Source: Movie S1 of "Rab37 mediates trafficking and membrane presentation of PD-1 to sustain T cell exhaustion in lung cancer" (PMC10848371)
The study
The authors ask how PD-1, an inhibitory receptor on the surface of T cells, is moved inside cells and brought to the plasma membrane, and whether the small GTPase Rab37 has a role in this. They use T cells, cultured cell lines, mice and lung cancer patient samples.

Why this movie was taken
To watch both proteins live near the cell surface. Jurkat T cells grow in suspension and are hard to film, so human 293T cells were used instead, transfected to express PD-1 tagged with GFP (green) and Rab37 tagged with RFP (red); pixels with both signals look yellow to orange. Imaging is TIRF, which shows only about 100-200 nm next to the plasma membrane, with 491 and 561 nm lasers. Single merged panel. The printed clock appears to run from 0 to about 44.7 s over 215 frames (about 0.2 s apart); the caption instead gives every 6 s over 18 s, which seems to describe the figure stills. Scale bar 20 µm. A companion movie shows cells with an RFP control vector.

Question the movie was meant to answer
Where are the PD-1 and Rab37 signals near the cell surface relative to each other, and do they move over time, and if so how?

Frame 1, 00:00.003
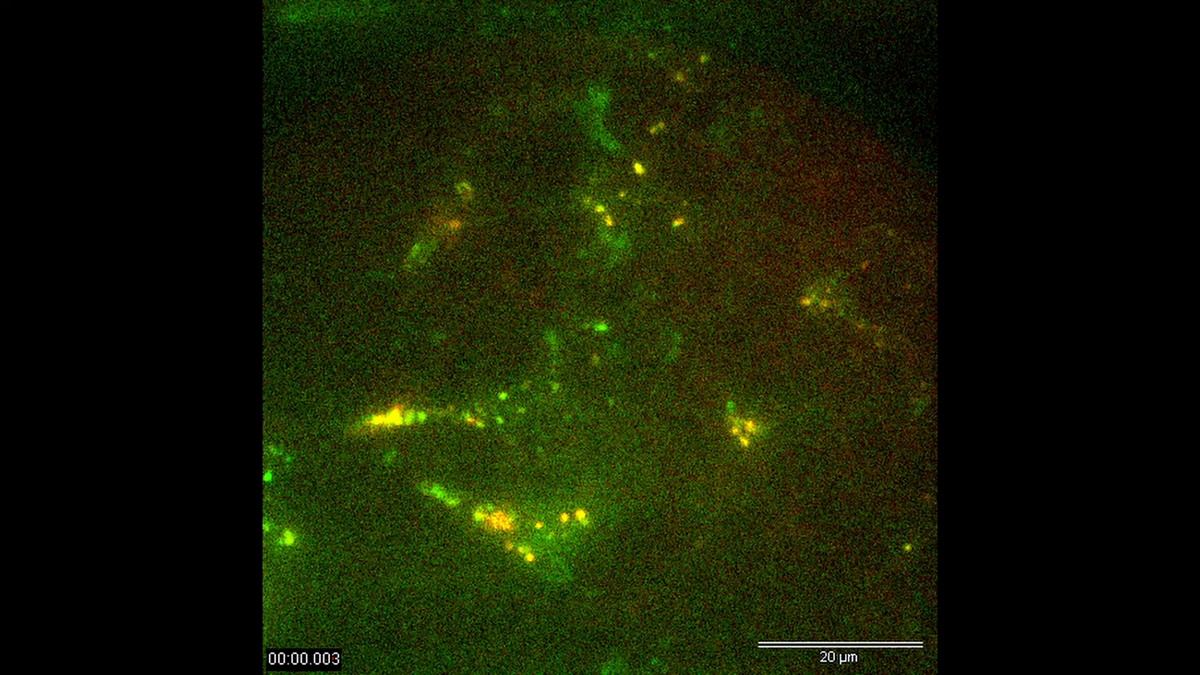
These 293T cells carry PD-1-GFP on discrete membrane compartments close to the plasma membrane, and many of these also give signal in the RFP-Rab37 channel. PD-1 is a transmembrane protein, so it has to travel in membrane: it is made in the ER, passes through the Golgi and reaches the surface in carriers, and it can be internalised and recycled. Rab GTPases act as switches on such carriers. In their GTP-bound form they sit on the membrane and recruit effectors for transport, tethering and fusion, and in insulin-secreting cells loss of Rab37 reduces granule docking and exocytosis (PMC3694898). The movie tests whether Rab37 travels with PD-1 near the surface.

At the start, both signals share many separate puncta as well as denser groups, including an elongated one several micrometres long that is probably many carriers packed together or a larger endosomal compartment. The overlap is incomplete: some puncta and the hazier patches show mainly PD-1, so part of its pool lies outside detectable Rab37 membranes, while a few spots lean toward Rab37. Overlap alone is weak evidence. It fits shared vesicles but also close neighbours, overexpression could increase it, and with the RFP control vector more than half of PD-1 puncta near the surface also show RFP-channel signal, perhaps from the tag or autofluorescent lysosomes. A single frame cannot separate outgoing from internalised PD-1; joint movement would be stronger evidence for shared carriers.

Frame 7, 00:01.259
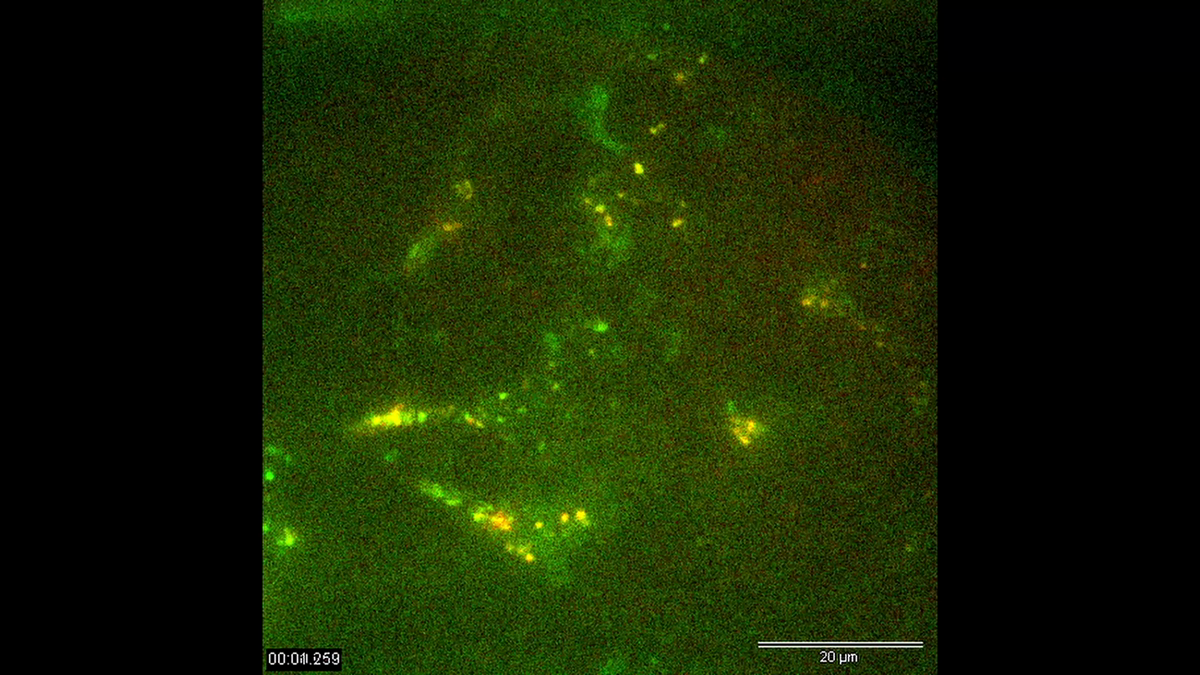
Most PD-1 compartments hold their positions over this 1.3 s, and those that carry Rab37 keep both signals. The elongated group, the lower clusters and the bright double-positive puncta barely shift. These membranes are probably tethered, docked or held in crowded cortex, since motor-driven carriers commonly cover about a micrometre per second in other cells. Staying together while stationary does not yet show that the two proteins travel together. One small double-positive punctum between the clusters is an exception: it holds still to about 0.8 s and then shifts about 0.6 µm by 1.3 s, keeping both signals, a first hint of joint movement.

One isolated punctum carrying both proteins, far from the clusters near the lower edge of the field on the side of the scale bar, is lost from the membrane layer: it stays bright for roughly the first 0.4 s, falls to about half within one 0.2 s frame and to a faint remnant by 1.3 s. PD-1 and Rab37 fall together. The carrier may have moved deeper, out of the thin TIRF layer, or fused with the plasma membrane. PD-1 does not rise in the membrane around the site as the spot is lost, so fusion is not shown.

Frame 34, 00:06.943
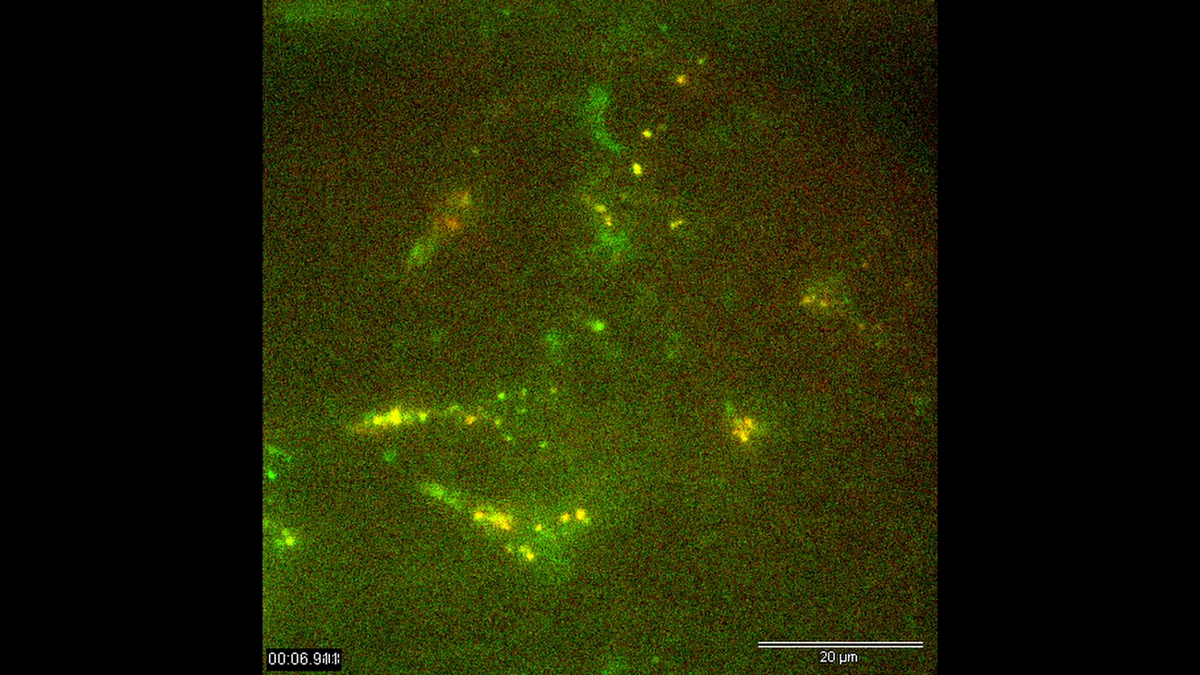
PD-1 and Rab37 now move together near the surface. The small double-positive punctum between the clusters that had just begun to shift glides about 2 µm in 3 s, passing obliquely toward the bright PD-1-rich compartment there, and fades from view by about 4.6 s without reaching it. Both signals travel with it at first, and Rab37 becomes hard to detect before PD-1 does. Its speed, about 0.6 µm per second, fits a motor run or a carrier dragged through cortex, and the fading suggests that it sinks out of the TIRF layer.

In the upper group, one member of a close double-positive pair separates from its neighbour and creeps just under a micrometre over 5.7 s, still carrying both signals, while the bright punctum just below it barely shifts. That slow pace suggests a tethered or cortex-hindered carrier more than a sustained motor run.

Near the elongated group, small PD-1-rich puncta also turn over: one appears at about 3 s and persists, while fainter ones above fade. They may enter or leave the TIRF layer; neither delivery to the membrane nor internalisation is shown. The large clusters stay anchored. Their Rab37 signal falls slightly faster than their PD-1 signal while the background rises in both channels, a bleaching or display effect that cannot be read as Rab37 recruitment or release.

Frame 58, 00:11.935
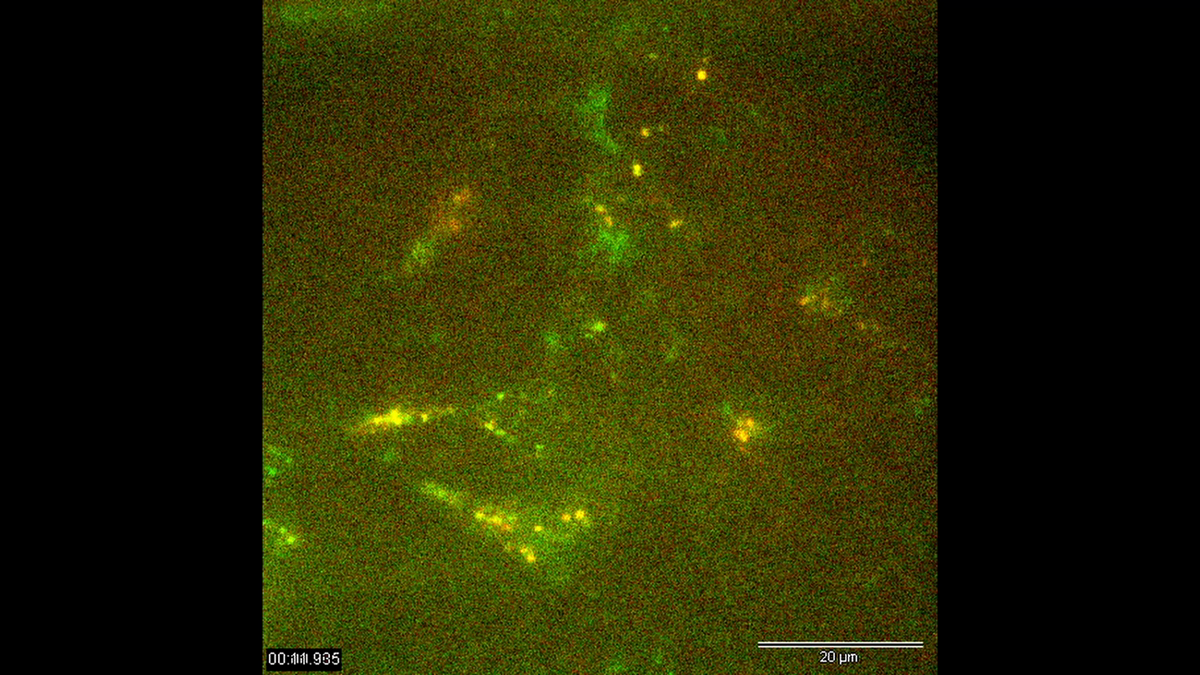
PD-1 and Rab37 now travel together over micrometres, stronger evidence for a shared carrier than the earlier short moves. The double-positive punctum at the far end of the upper group first brightens in both signals, by more than half between about 6.7 and 8 s, as if the carrier rises toward the membrane, and over the same seconds it sets off. It covers about 2.5 µm in 5 s along a nearly straight path. It advances at nearly 0.9 µm per second, almost stops between about 8.5 and 10 s, then resumes the same way, both signals staying together. This stop-and-go progress suggests motor-driven transport along a cytoskeletal track, probably a microtubule, with a brief hold-up, so tethering does not describe every carrier.

Beside the elongated group, a Rab37-leaning punctum first stays put, then from about 9 s shifts some 2 µm away from the group, and ends in a short line with PD-1-rich neighbours. They may share a track or form a tubule; crowding leaves contact and fusion uncertain.

The hazy PD-1 patch beside the upper group, which shows little Rab37, is brighter and broader than it was at the start, while the strand-like PD-1 patch nearby is unchanged. The large clusters remain anchored, so only a subset of carriers is mobile. Lateral travel shows neither surface delivery nor that Rab37 drives the movement.

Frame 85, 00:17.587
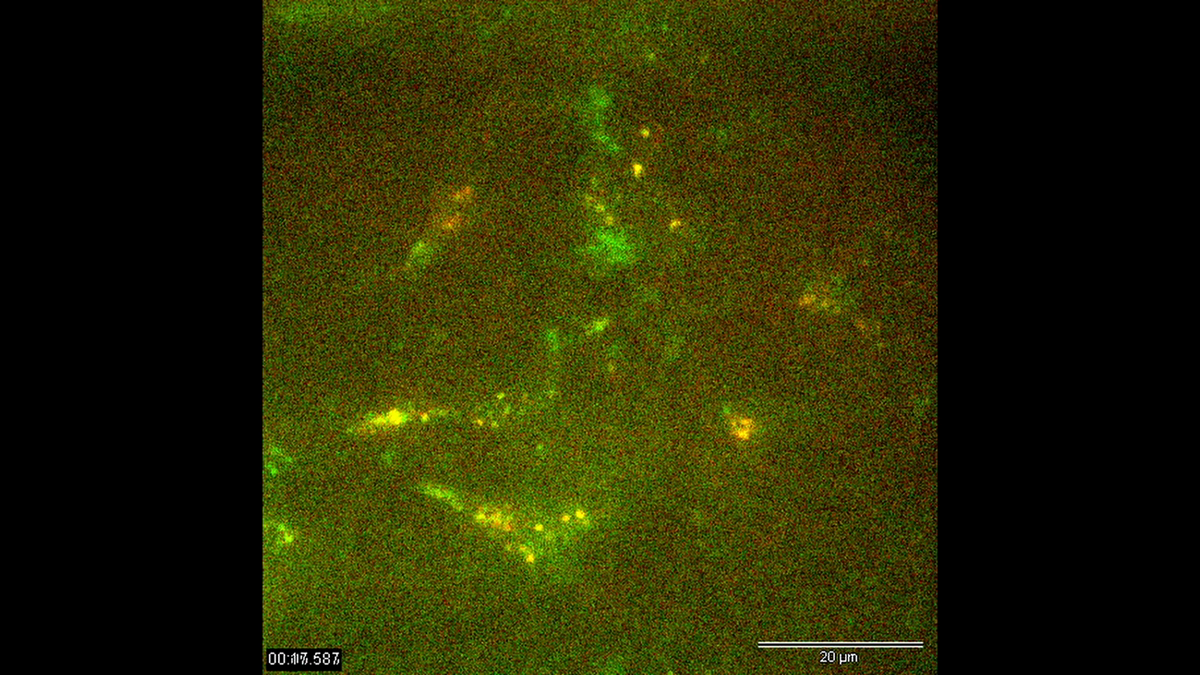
The double-positive carrier that had travelled through the upper group is now lost from the evanescent layer. It dims slowly from about 12.8 s, then falls abruptly between 13.6 and 13.8 s to a faint remnant that is nearly gone by 14.4 s. PD-1 and Rab37 fall together. The fainter punctum just ahead of it was there before and stays. The slow dimming suggests the carrier moving deeper and the sudden drop would also fit fusion, but no PD-1 halo spreads from the site.

Between the clusters, a small punctum carrying both proteins appears at about 12.3 s, roughly 3.5 µm from a PD-1-rich compartment, and closes that gap over about 5 s. By 17.4 s the two form one elongated spot. This directed approach suggests slow transport and perhaps tethering, but fusion cannot be told from close contact.

Beside the elongated group, the double-positive carrier that had moved outward turns round: it stops at about 12.3 to 13.2 s and by 16.1 s has come back about 2 µm. The short line breaks into distinct puncta as it backs out, between about 14.6 and 15.7 s, so the line was neighbouring carriers more than a lasting tubule. Opposing motors on one track would explain the reversal.

The hazy PD-1 patch beside the upper group keeps growing, now about twice its starting area, with little Rab37. Nearby structures do not brighten with it, so PD-1 is gathering there or that membrane is settling closer to the glass. The large clusters remain anchored.

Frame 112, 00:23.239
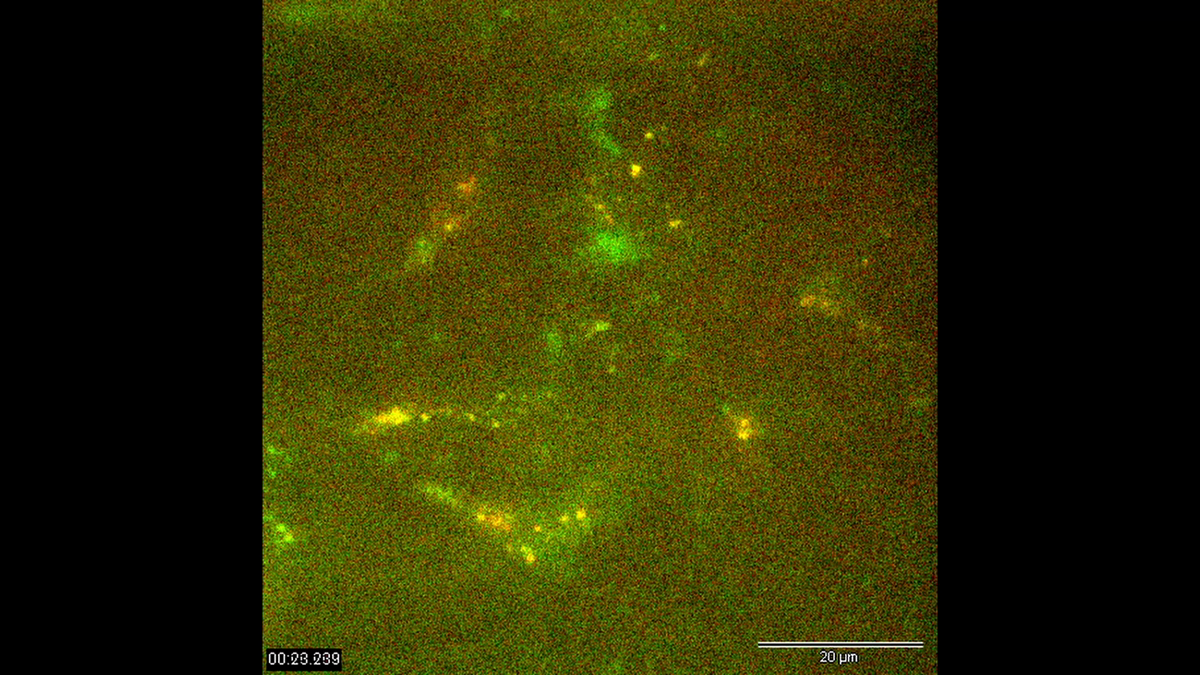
PD-1 carriers are mostly parked in this interval, and the clearest movement is the continued return of the carrier beside the elongated group. After a pause of about 1.5 s, this punctum with PD-1 and Rab37 moves a further 1.2 µm toward the group, covering much of that distance by 18.4 s, and holds its place from about 19.9 s. Its position can be followed from frame to frame from its outward run, so one carrier probably travelled both ways, as happens on microtubules in other cells where opposing motors drive bidirectional movement (PMC4021352). Run, pause and run again suggest brief motor engagement rather than free diffusion.

Meanwhile PD-1 keeps gathering in the hazy patch beside the upper group, which is by now about twice as bright above background as at the start and nearly three times as broad, still with little Rab37. The growth is smooth, with no single carrier seen to burst there, which fits spreading or approaching surface membrane as well as PD-1 delivery.

The two compartments that met between the clusters stay joined, with a brighter end and a fainter tail. Contact lasting over 5 s favours tethering over a chance pass, though fusion remains unproven. A PD-1-rich punctum between the elongated group and the lower cluster fades out by about 20 s, probably moving deeper.

In the upper group, the bright double-positive punctum is almost still, while its upper neighbour creeps about half a micrometre, keeping both signals. The large clusters remain anchored, and no PD-1 halo marks delivery to the surface.

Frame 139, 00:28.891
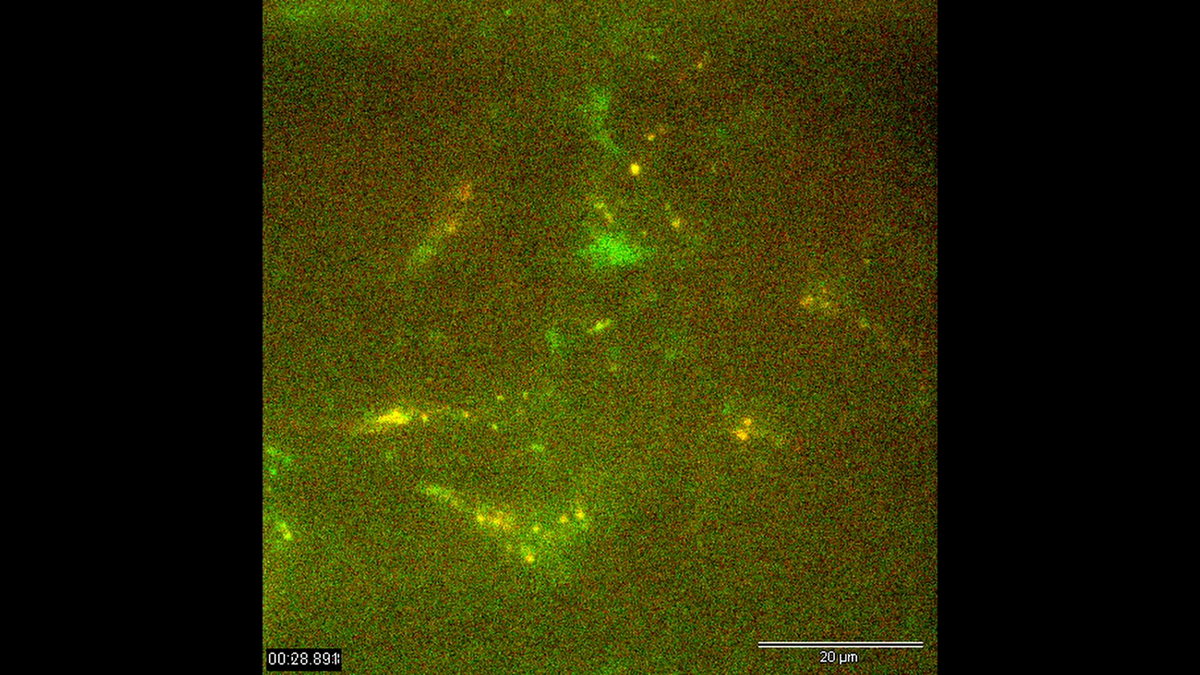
PD-1 carriers mostly stay parked, but one PD-1-rich compartment reappears in the layer next to the membrane. Between the elongated group and the lower cluster, the site that a PD-1-rich punctum had occupied until about 18 s is empty at about 26 s, fills again at about 27 s and stays filled to 28.9 s, with no visible lateral approach. The same compartment may have bobbed out of the layer and back, or a second one may have risen at the same docking spot; local accumulation of PD-1 is also possible. Its persistence without a spreading halo argues against full fusion within these 2 s. Rab37 is weak there, so detectable Rab37 does not mark every PD-1 compartment near the surface.

Beside the elongated group, the double-positive punctum that reversed hops almost 1 µm closer by 25.3 s and then stops. Another short run followed by a pause fits intermittent transport with capture or hindrance in crowded cortex.

The hazy PD-1 patch beside the upper group still broadens and brightens, but more slowly. The two compartments between the clusters remain joined, now over 11 s after meeting, which strengthens tethering or fusion without separating them. The bright upper punctum and the large clusters remain anchored.

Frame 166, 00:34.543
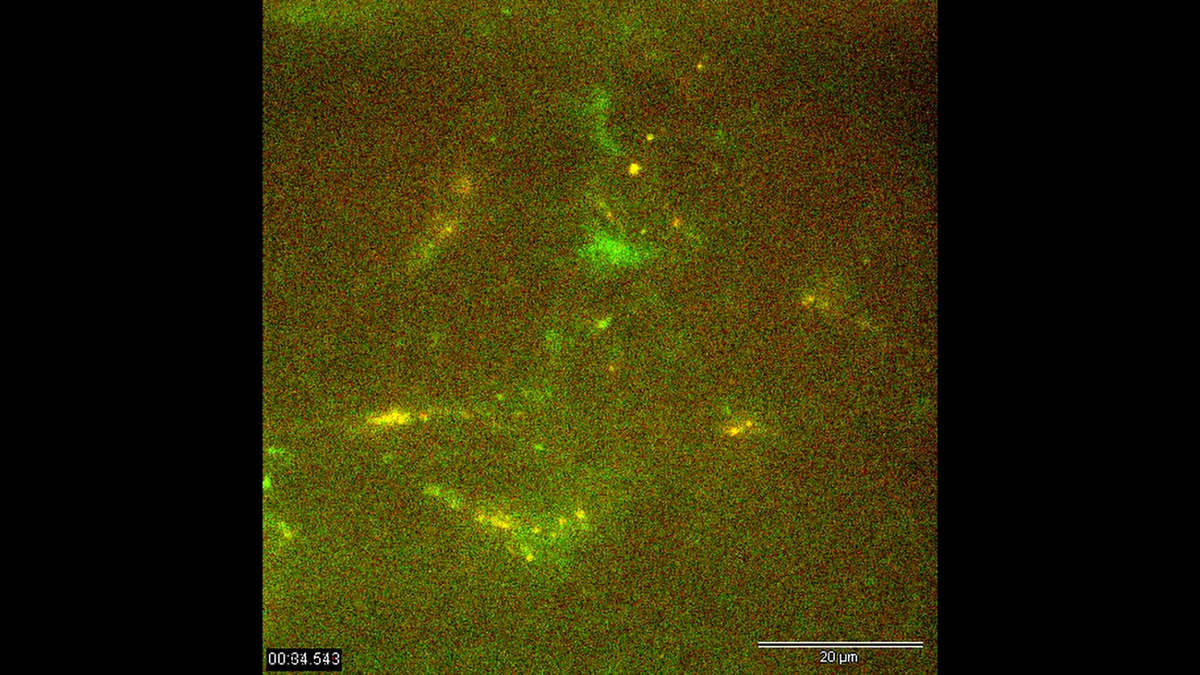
PD-1 carriers move within an apparently anchored group: in the small double-positive group far from the elongated one, one of two bright members slides about 1 µm around its neighbour, mostly between 29.7 and 33 s. Both members keep PD-1 and Rab37 and the gap stays near 2 µm, which suggests separate carriers on a shared scaffold or track, though remodelling of one larger endosome is possible.

At the edge of the field, a PD-1-rich compartment shifts about 1.5 µm. It starts with almost no detectable Rab37, so visible Rab37 does not accompany all PD-1 movement, and it ends against a small Rab37-bearing punctum, which makes the weak Rab37 signal there at the end hard to assign.

Beside the elongated group, several small puncta fade, a double-positive one almost to background by 34.5 s, while the carrier that had reversed stays parked nearer the group. The PD-1-rich compartment that had reappeared near the lower cluster dims by about a third after 30.8 s but remains in place. These carriers may have moved slightly deeper; no halo supports fusion. The compartments that met between the clusters now look more compact, consistent with merging or with the tail leaving the layer. The bright upper punctum stays parked, and the hazy PD-1 patch beside the upper group stops brightening by about 32 s, at more than twice its starting level, so whatever brought PD-1 or membrane there has levelled off.

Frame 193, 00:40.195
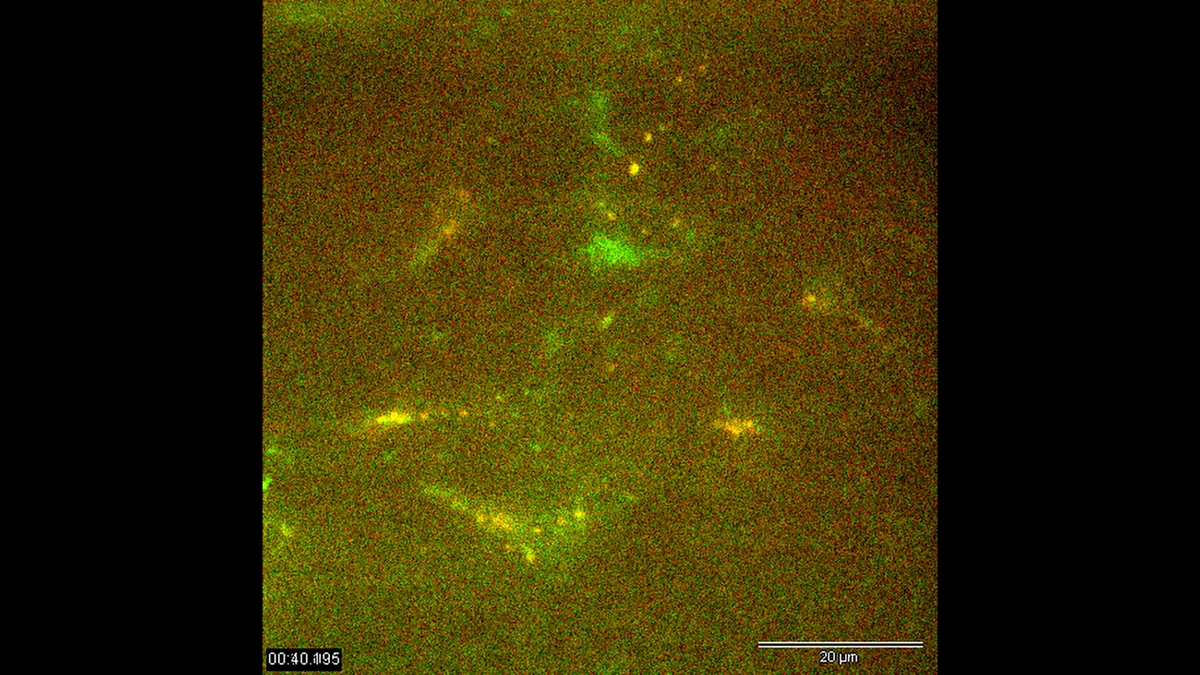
PD-1 carriers mostly hold position, and the clearest change is a rearrangement in the small double-positive group where two members had shifted around each other. By about 37 to 38 s a third, Rab37-leaning member is distinct on the side facing the other clusters, roughly 2 µm from the brightest one, and by 40.2 s the group forms a short row. A carrier may have risen into the layer beside the others, or a larger endosome may have extended; no approach path separates these.

Two other compartments come into view without a lateral approach, probably from deeper in the cell. At the far end of the upper group, where the long-travelling carrier had once started, a punctum with both signals, leaning toward Rab37, emerges from about 35.5 s and strengthens. Beyond the tip of the lower cluster, a small punctum appears by about 37 s and persists, PD-1 stronger but with Rab37 at about half its level. Reuse of the same place hints at a preferred entry or docking spot, though this is a single case.

The compartments that met between the clusters shift about half a micrometre together as one unit, which favours firm attachment or fusion over chance overlap. Beside the elongated group, a double-positive punctum brightens again by 35.5 s where one had dimmed, so its loss was probably a brief change in depth or signal. The bright upper punctum stays parked, and no PD-1 halo indicates fusion.

